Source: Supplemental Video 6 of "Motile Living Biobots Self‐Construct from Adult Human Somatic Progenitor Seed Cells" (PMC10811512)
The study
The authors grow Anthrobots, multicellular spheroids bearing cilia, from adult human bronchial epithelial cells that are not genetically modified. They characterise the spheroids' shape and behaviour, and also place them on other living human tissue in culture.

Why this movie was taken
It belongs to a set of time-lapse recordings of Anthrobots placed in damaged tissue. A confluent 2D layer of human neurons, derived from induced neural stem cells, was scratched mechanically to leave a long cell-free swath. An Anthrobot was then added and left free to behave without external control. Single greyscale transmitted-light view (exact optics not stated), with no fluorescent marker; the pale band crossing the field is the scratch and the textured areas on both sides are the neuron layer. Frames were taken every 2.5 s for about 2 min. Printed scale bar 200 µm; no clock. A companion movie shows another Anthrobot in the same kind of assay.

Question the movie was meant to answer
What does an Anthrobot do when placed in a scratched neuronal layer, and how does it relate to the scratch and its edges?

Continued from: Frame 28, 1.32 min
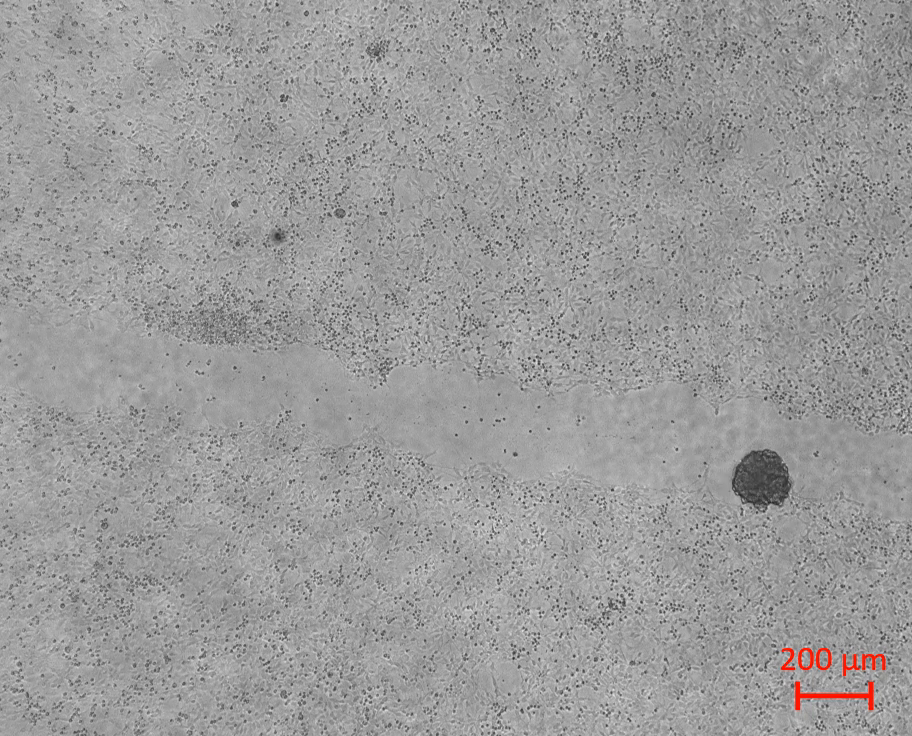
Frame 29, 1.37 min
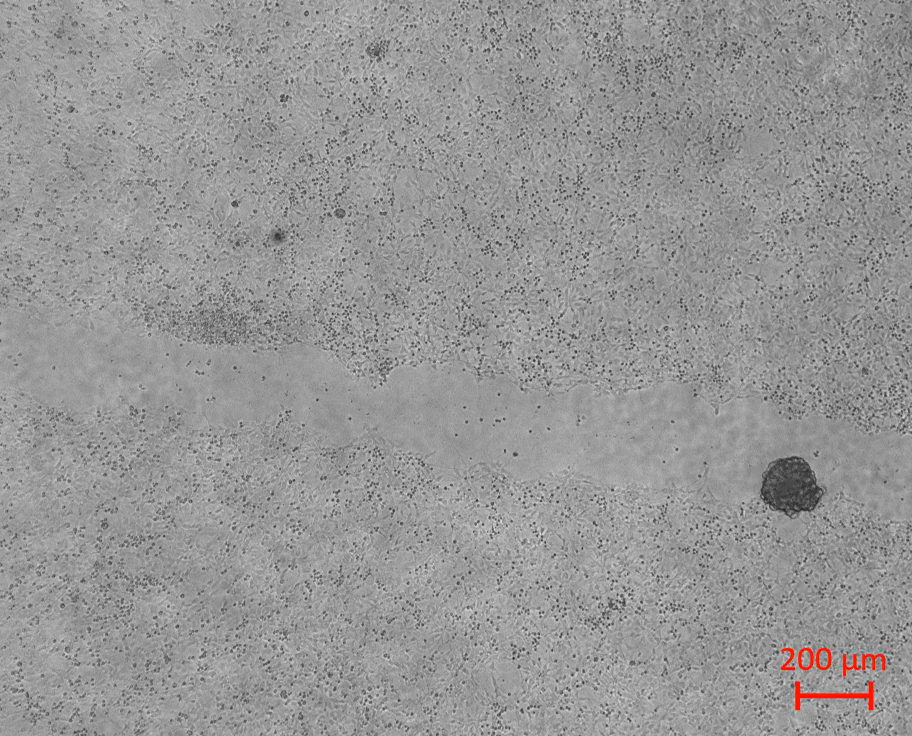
The Anthrobot slows again while holding to the wound edge, advancing about 75 µm in roughly three seconds. At about 25 µm/s it moves at about half the pace of its last burst, and its heading dips slightly toward the neurons, with its lower flank still over the margin.

A pointed cellular lobe is back on the leading side, just above the bumps along the lower rim, and the bot again shows the surface seen in earlier slow spells. This is another slowdown paired with the lobe, which fits a body rocking between two postures. Tilting may turn cilia away from the direction of travel, but drag on the neuron side could also both slow the bot and tip it that way, so cause and effect remain open.

The neuronal process passed earlier keeps its position and shape, and the newly uncovered margin shows no visible tear. A small clump on the bare substrate stays put although the bot's rim comes within about 30 µm, so it is probably attached and says little about ciliary flow.

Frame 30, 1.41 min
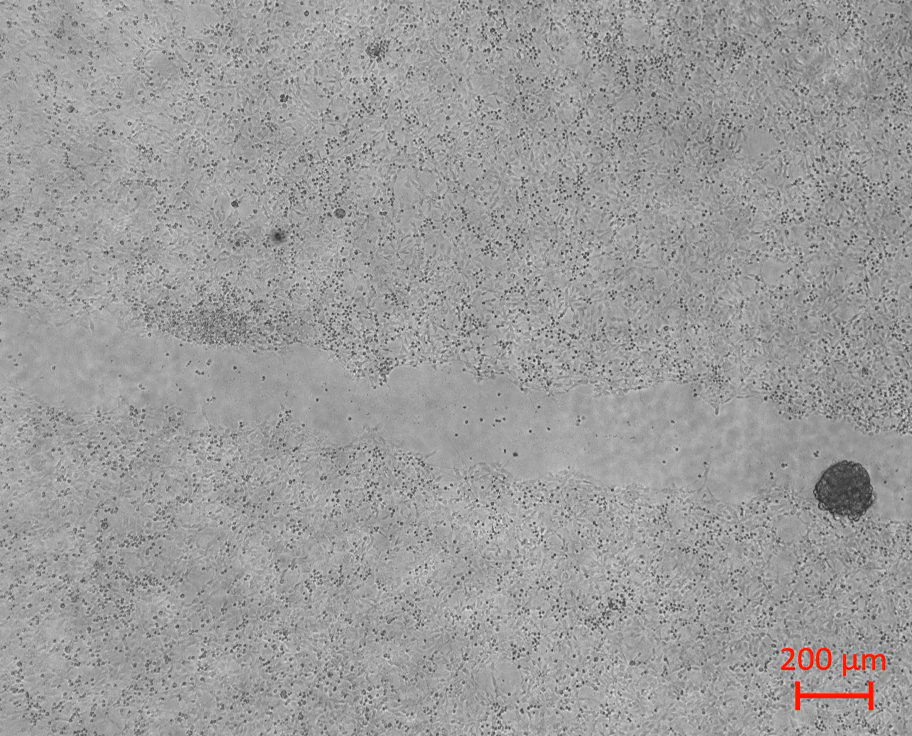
The Anthrobot accelerates again along the wound edge, covering about 140 µm in roughly three seconds, near 50 µm/s and almost double its last pace. Its heading stays nearly lengthwise while its lower flank covers a small neuronal projection, so drag from neurons again does not simply set its speed.

The pointed lobe has gone from the leading outline, leaving a rounder face with only small bumps. This repeats the pairing of fast runs with loss of the lobe, and the surface in view again matches an earlier lobeless posture, so the body is probably rocking, with whatever change in ciliary thrust that brings. Two-dimensional outlines cannot show the tilt axis or which change comes first.

The passage has disturbed loose material. A single round body on the bare substrate in front of the margin reappears as two touching bodies, probably a stacked or attached pair tipped over as the bot crossed it, and two small bodies beside it have shifted about 2 to 3 µm. All were there before the bot arrived, so they were not shed from it. The clump the rim passed closely keeps its place, supporting attachment. The exposed margin and its thin process remain intact, with no visible closure.

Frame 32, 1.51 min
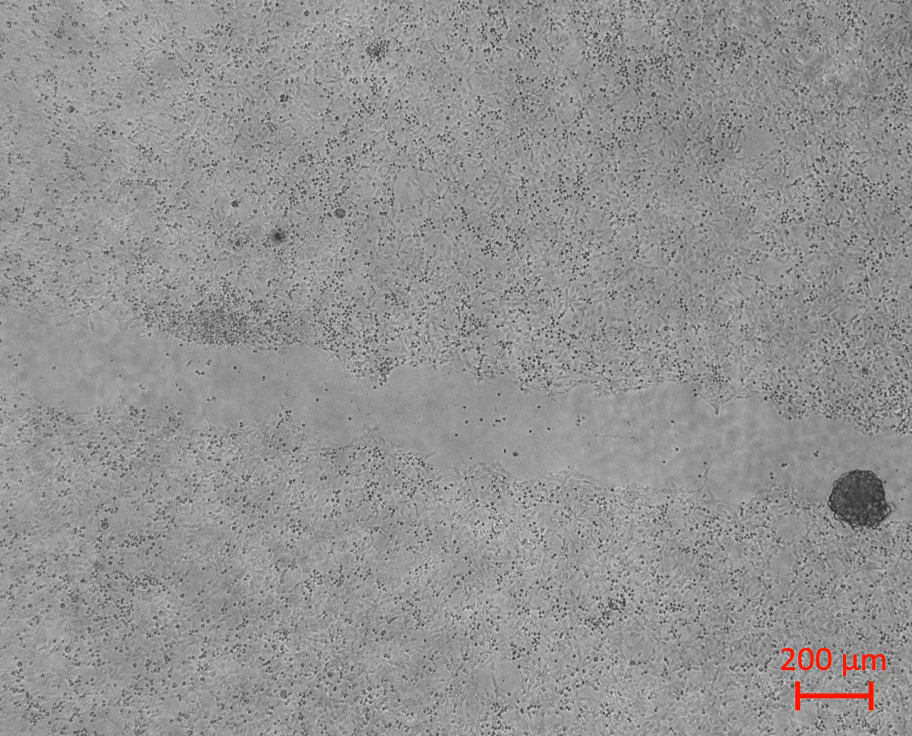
The Anthrobot slows sharply on the wound edge without stopping, creeping only about 45 µm in roughly six seconds. It falls to about 9 µm/s and then 6, after a run near 50 µm/s. Its heading bends toward the neurons, about 30° off its earlier nearly lengthwise course, and its lower flank still overlies the margin.

A pointed cellular lobe grows out of the leading side during the crawl, again pairing slowing with the lobe's return. A tilt that turns cilia out of line with travel still fits, and the bent heading is what redirected thrust would give. Drag from the neurons beneath could cause the same slowing and turn. The earlier stall in the gap also combined slowing, lobe emergence and a turn toward this margin without clear contact, so contact with neurons is not needed for the pattern, although it may still add to it.

The small clumps on the bare substrate and the thin neuronal process behind the bot stay in place, and the scratch remains open.

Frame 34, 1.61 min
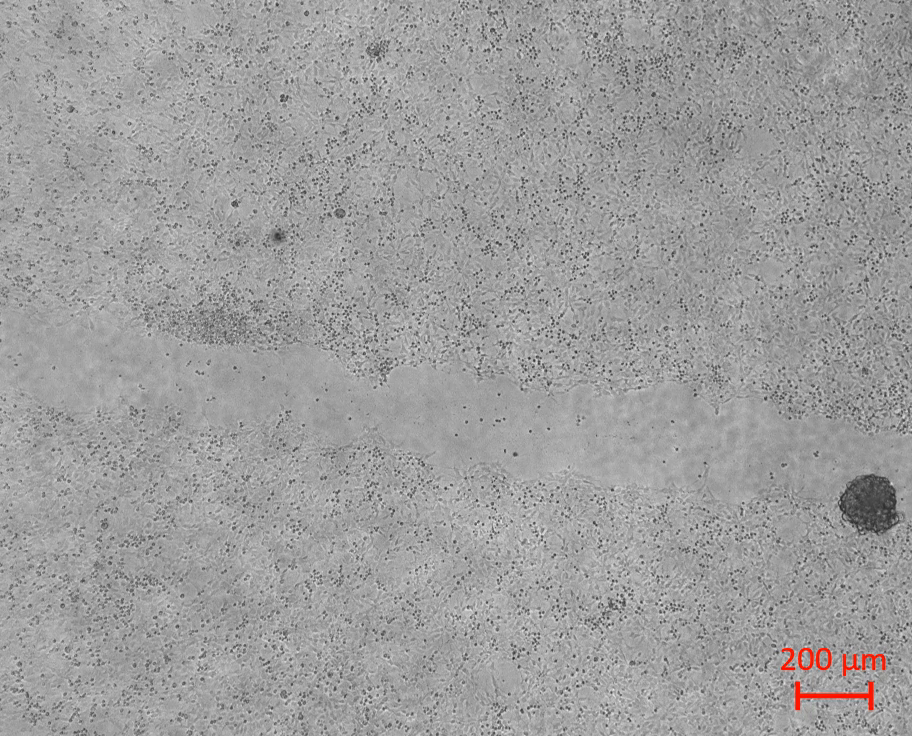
The Anthrobot is slowing further at the wound edge and has nearly stalled, drifting only about 30 µm in six seconds, at roughly 6 and then 4 to 5 µm/s. Its crawl has now lasted about twelve seconds, its longest slow spell so far. Its residual drift still angles slightly toward the neurons, and its lower flank remains over the margin.

The cellular lobe stays out on the leading lower rim, while the body turns perhaps 10° toward the neurons. Its persistence extends the pairing of slow travel with an exposed lobe, and the rocking between postures has nearly stopped. Probably the bot is held in an orientation where its ciliary thrusts largely cancel or press it against the layer. Growing drag from the neurons, or weaker beating, would look much the same; the earlier rapid recovery from a similar stall makes permanent ciliary failure less likely.

The exposed neurons, thin process and nearby clumps show no visible displacement.

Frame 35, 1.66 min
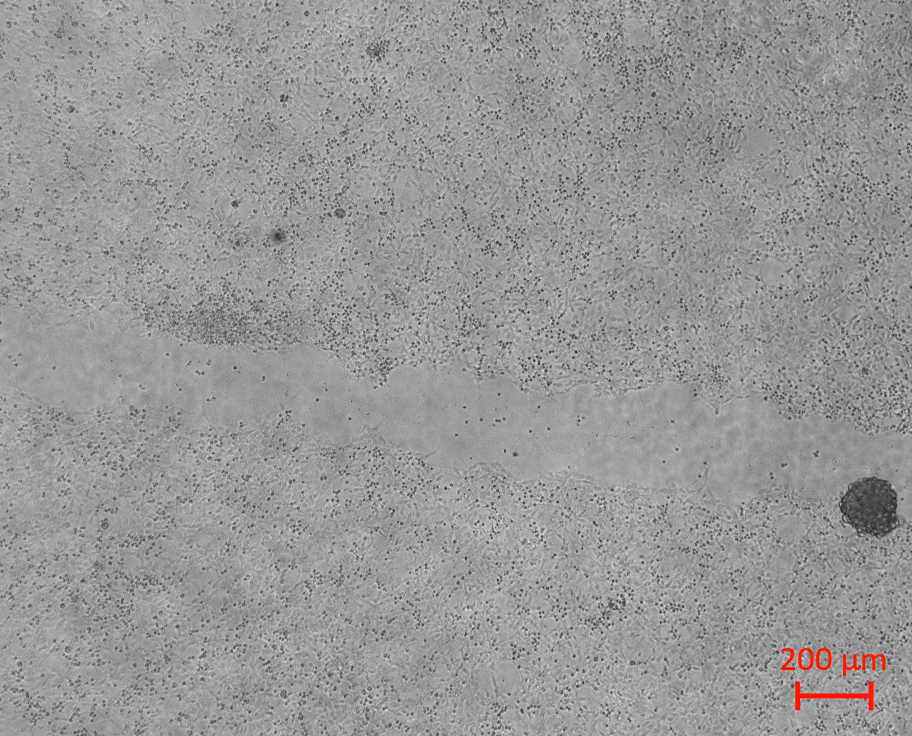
The Anthrobot has all but stopped lengthwise travel and is easing sideways onto the neuronal layer, shifting only about 8 µm in roughly three seconds. At about 3 µm/s, this is among its slowest motion so far. The drift points almost straight across the margin, so a little more of its lower flank now lies over the neurons.

The lobe stays exposed on the leading lower rim and moves with the spheroid, turning by a few degrees at most. The bot therefore still holds the orientation that went with the slowdown. Its remaining ciliary thrust is probably directed mainly into the layer, while drag or adhesion there resists advance. Weaker beating with passive settling could look similar, and cilia remain unresolved.

So far the bot is not anchored, because it still creeps. The neurons beside it, the thin process and the clumps on the bare substrate show no visible displacement, and the scratch stays open.

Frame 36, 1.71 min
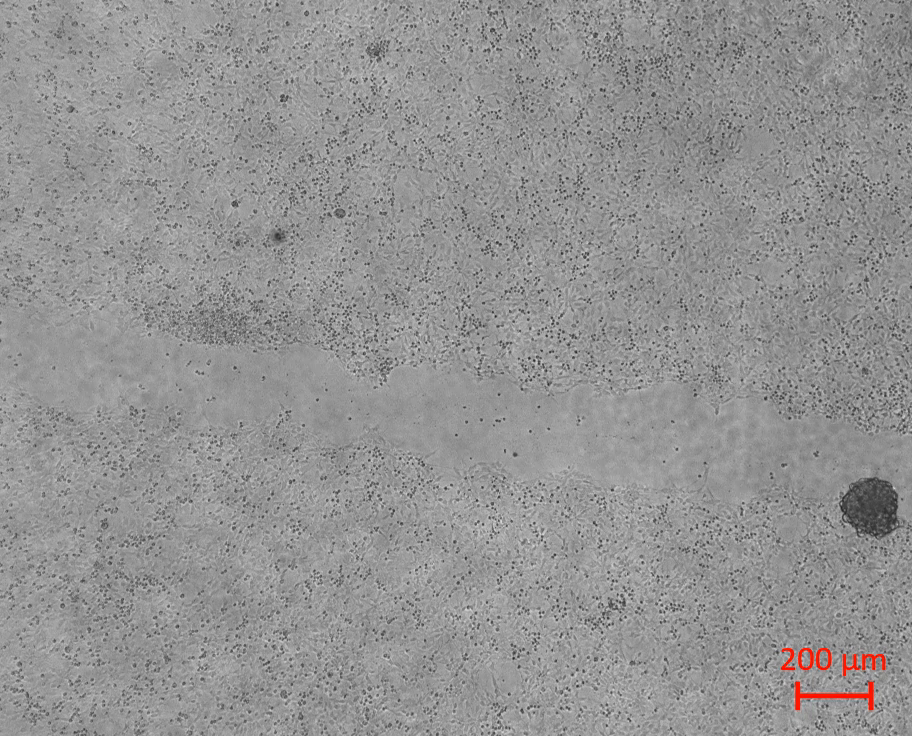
The Anthrobot has now effectively stopped on the wound edge. Over roughly three seconds it shifts by no more than a micrometre or two, which is close to what can be measured here, so the sideways easing onto the neurons seen in the last interval has not clearly continued. Its flank still overlies the margin and the lobe keeps its place on the leading lower rim, so turning and tilting have all but halted along with travel.

The loss of both movements suggests that the bot's thrust and turning forces are balanced by contact with the layer, through drag, snagging or early adhesion. Ciliary forces that cancel, or a pause in beating, would look the same because cilia are unresolved. Its slowing over about 18 seconds, from crawl to standstill, fits a gradual loss of net thrust or growing resistance, but three seconds cannot establish anchoring. The neighbouring neurons and the open scratch show no visible response.

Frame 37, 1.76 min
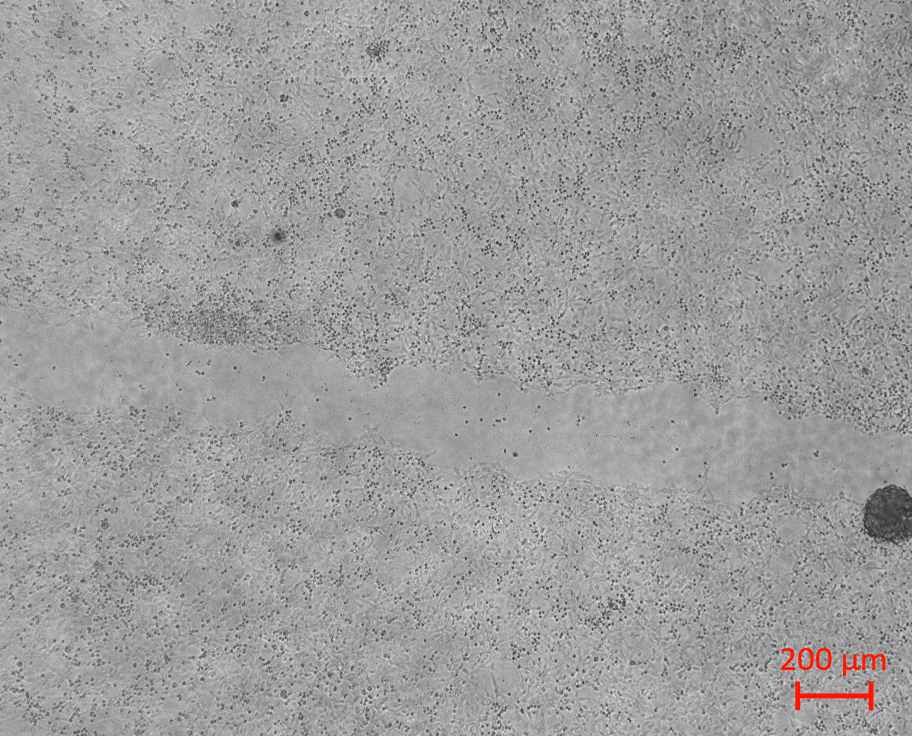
The Anthrobot has broken out of its standstill and is travelling along the wound edge again, covering about 65 µm in roughly three seconds, or just over 20 µm/s. The halt was therefore a reversible pause: any adhesion to the layer was too weak to hold it, and its propulsion had not failed for good. Either a small tilt brought ciliary thrust back into line or beating strengthened enough to overcome drag; cilia remain unresolved.

Its heading runs mostly lengthwise but angles some 15 to 20° toward the neurons, so more of its body now overlies the mat. Recovery while moving further onto neurons again argues that contact alone does not set its speed. Its leading side has passed out of view, so whether the lobe withdrew as in earlier recoveries cannot be tested.

The neurons it rested against reappear as a continuous margin with no visible tear. A small body uncovered near its upper rim sits where one lay before the bot arrived, so it was not shed. The scratch stays open.

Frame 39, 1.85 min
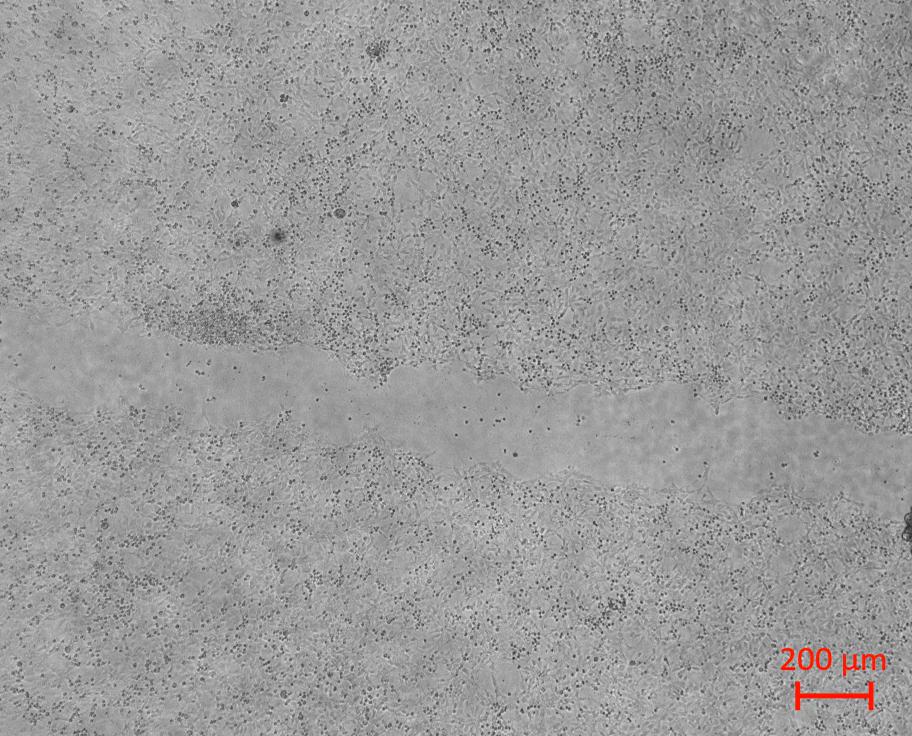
The Anthrobot is leaving the field of view, still on the wound edge, after a brief recovery and probably another slowdown. Its trailing rim first advances about 90 µm in roughly three seconds, near 30 µm/s, so the pickup after standstill continued and contact with the neurons had not anchored it. The rim then moves only 10 to 20 µm, or about 5 µm/s.

That second figure is uncertain. Only a sliver remains visible, and its smooth curve has given way to two or three small cellular bumps. If turning or tilting has brought these bumps to the rear, the body may have moved farther than its rim suggests. Such turning would fit thrust being redirected again, but the leading lobe cannot be checked.

The rim also shifts slightly toward the neurons, roughly following the slanting margin. The uncovered neurons form a continuous edge with no visible tear, the small body beside it stays fixed, and the scratch remains open.

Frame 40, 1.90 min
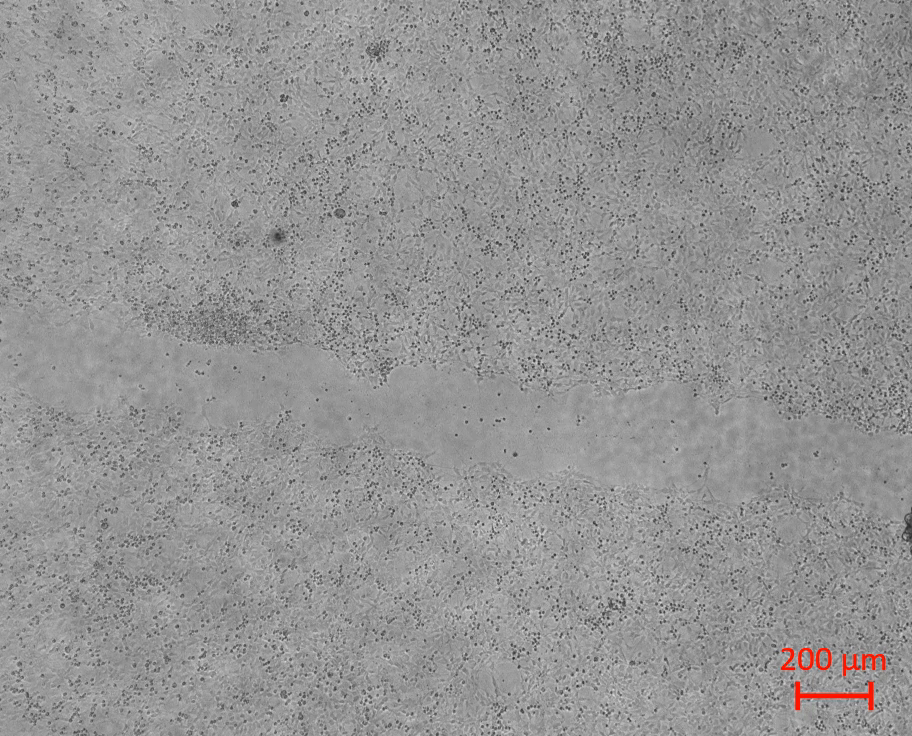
The Anthrobot has nearly stopped again on the wound edge instead of completing its exit. Over roughly three seconds its visible rim shifts by no more than about 5 µm, with no clear forward advance. The small cellular bumps remain exposed in nearly the same place, so there is little rolling either. This supports the earlier slow figure as a real slowdown, though the hidden body could still pivot or shift.

Travel and turning also stopped together in the previous standstill, which proved reversible. This pause probably has a similar cause: ciliary thrust balanced by drag or weak adhesion to the neurons, or aimed unproductively. A lull in beating would look the same, and three seconds cannot show lasting attachment.

The nearby neurons, the thin process and the bodies on the bare substrate keep their places. The scratch remains open, so the passage has left no visible tearing or repair on this short timescale.

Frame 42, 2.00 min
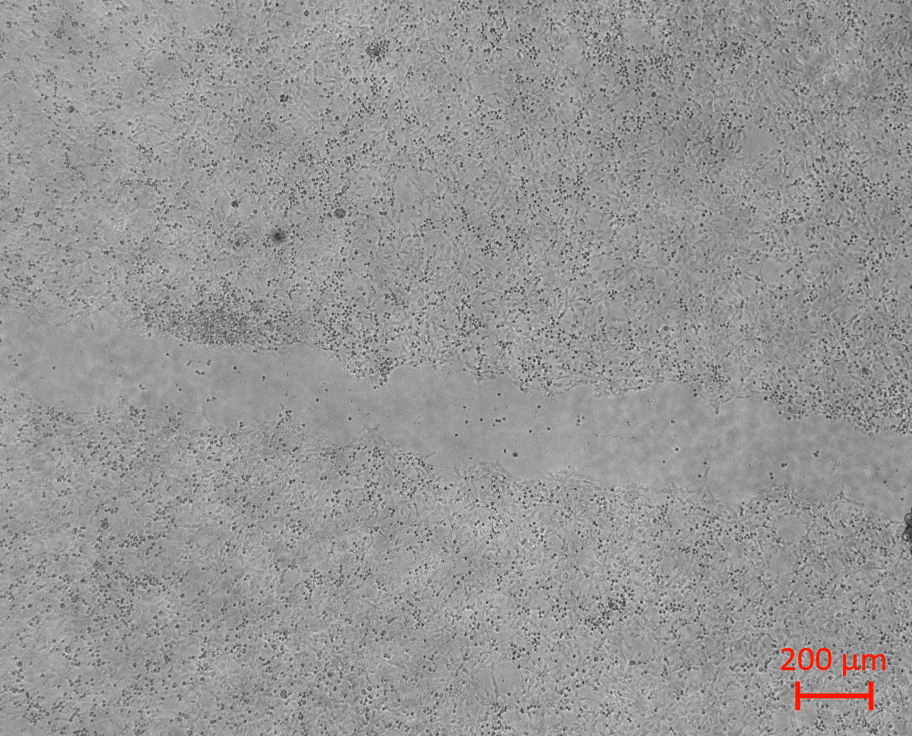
The Anthrobot stays halted on the wound edge. Over these six seconds its visible rim moves by no more than a few micrometres, and its small cellular bumps stay exposed in about the same place. With the preceding seconds, this makes roughly nine seconds without clear advance, longer than the near-complete standstill it escaped before. Rolling also seems to have stopped, although a pivot of the hidden body would be missed.

A longer pause makes a stable balance between ciliary thrust and drag or weak adhesion to the neurons more plausible. It still does not separate that from misdirected thrust or a lull in beating, and the earlier recovery argues against assuming permanent attachment.

The neuronal margins, the thin process and the bodies on the bare substrate are unchanged. In about two minutes the bot has run along most of the scratch, with intermittent edge contact and stop-and-go propulsion, leaving no visible tearing or closure. Any effect on repair would need much longer observation.

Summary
Airway epithelial cells normally beat their cilia to move mucus. On a free spheroid, outward-facing cilia should instead propel the whole body, and the travel seen here fits that, although cilia are never resolved. The Anthrobot, about 160 µm across, comes into view already in the scratch at about 0.15 min and travels lengthwise for over 2 mm. It first grazes one neuronal margin, then lies near the other side as the scratch slants, and meets a lobe of neurons there (0.73 min). It nearly stalls in the gap (about 0.98 min), then turns back to straddle the first margin (1.17 min).

Along that edge it alternates bursts of 45 to 55 µm/s with slower spells, halts at 1.71 min, restarts at 1.76 min, and stops again partly out of view from about 1.85 to 2.00 min. Speeds use the frame labels, about 2.9 s apart; the stated 2.5 s interval would raise them by about 17%. The same surface keeps returning to view, so the bot probably rocks about one orientation instead of rolling over. Uneven ciliary thrust, tilting and contact drag probably combine to set its speed and heading. The neurons show no visible tearing or closure, as expected over two minutes, since cells close wounds over hours.

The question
This movie answers the question partly. It clearly shows an Anthrobot moving along most of the visible scratch, sometimes in the gap and often overlapping an edge, without leaving for the intact layer. Its path is nearly straight (net distance about 97% of path length while fully in view) and runs within a few degrees of the scratch axis. Frames at 0.34–0.59 min show grazing of one margin, 0.73 min the approach to the other, 0.98 min the stall, and 1.17–1.85 min the edge run.

It does not show that the bot senses or seeks the wound. One fairly straight course nearly parallel to the scratch could arise by chance; departures from the edge favour intermittent contact over strict following. The authors list this bot as having a higher circular tendency, so its straight run might reflect guidance by the scratch, but no run away from a scratch is shown for it. In the companion movie a second bot also travels lengthwise along a scratch, with halts and restarts. Effects on repair are not tested, and behaviour after 2.00 min is unknown.

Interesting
1. A lobe shows on the leading side after nearly every slow step and is gone or small after nearly every fast one, with one clear exception as the bot leaves its stall in the gap (between 0.98 and 1.17 min). The lobe does not predict the next step's speed. Tilting may turn ciliary thrust out of line, or slowing may let the body tip. Confidence is moderate for the pairing and low for its cause; whole turns between frames would be missed. High-speed imaging of cilia, with surface marks to track orientation, would test this.

2. The bot halts on the edge and restarts within seconds (1.71–1.76 min). Thrust may be balanced by drag or weak adhesion, or beating may pause. The halt and restart are clear, but the cause is uncertain. Beat frequency measured during halts, on neurons and on bare substrate, would separate these.

3. The neuronal margin and a thin process stay in place after the bot passes (1.32 min), but a few loose bodies on the scratch floor do not. Two shift roughly 10 to 15 µm forward, and a single round body reappears as a touching pair (1.41 min). The bot thus probably pushes or drags weakly held material. The neuronal lobe it touched crept 2 to 3 µm over the movie, mostly before contact, so that is probably not the bot's doing. Confidence is moderate; subtler injury is untested. Tracer beads, traction-force imaging and calcium or viability reporters could test this.

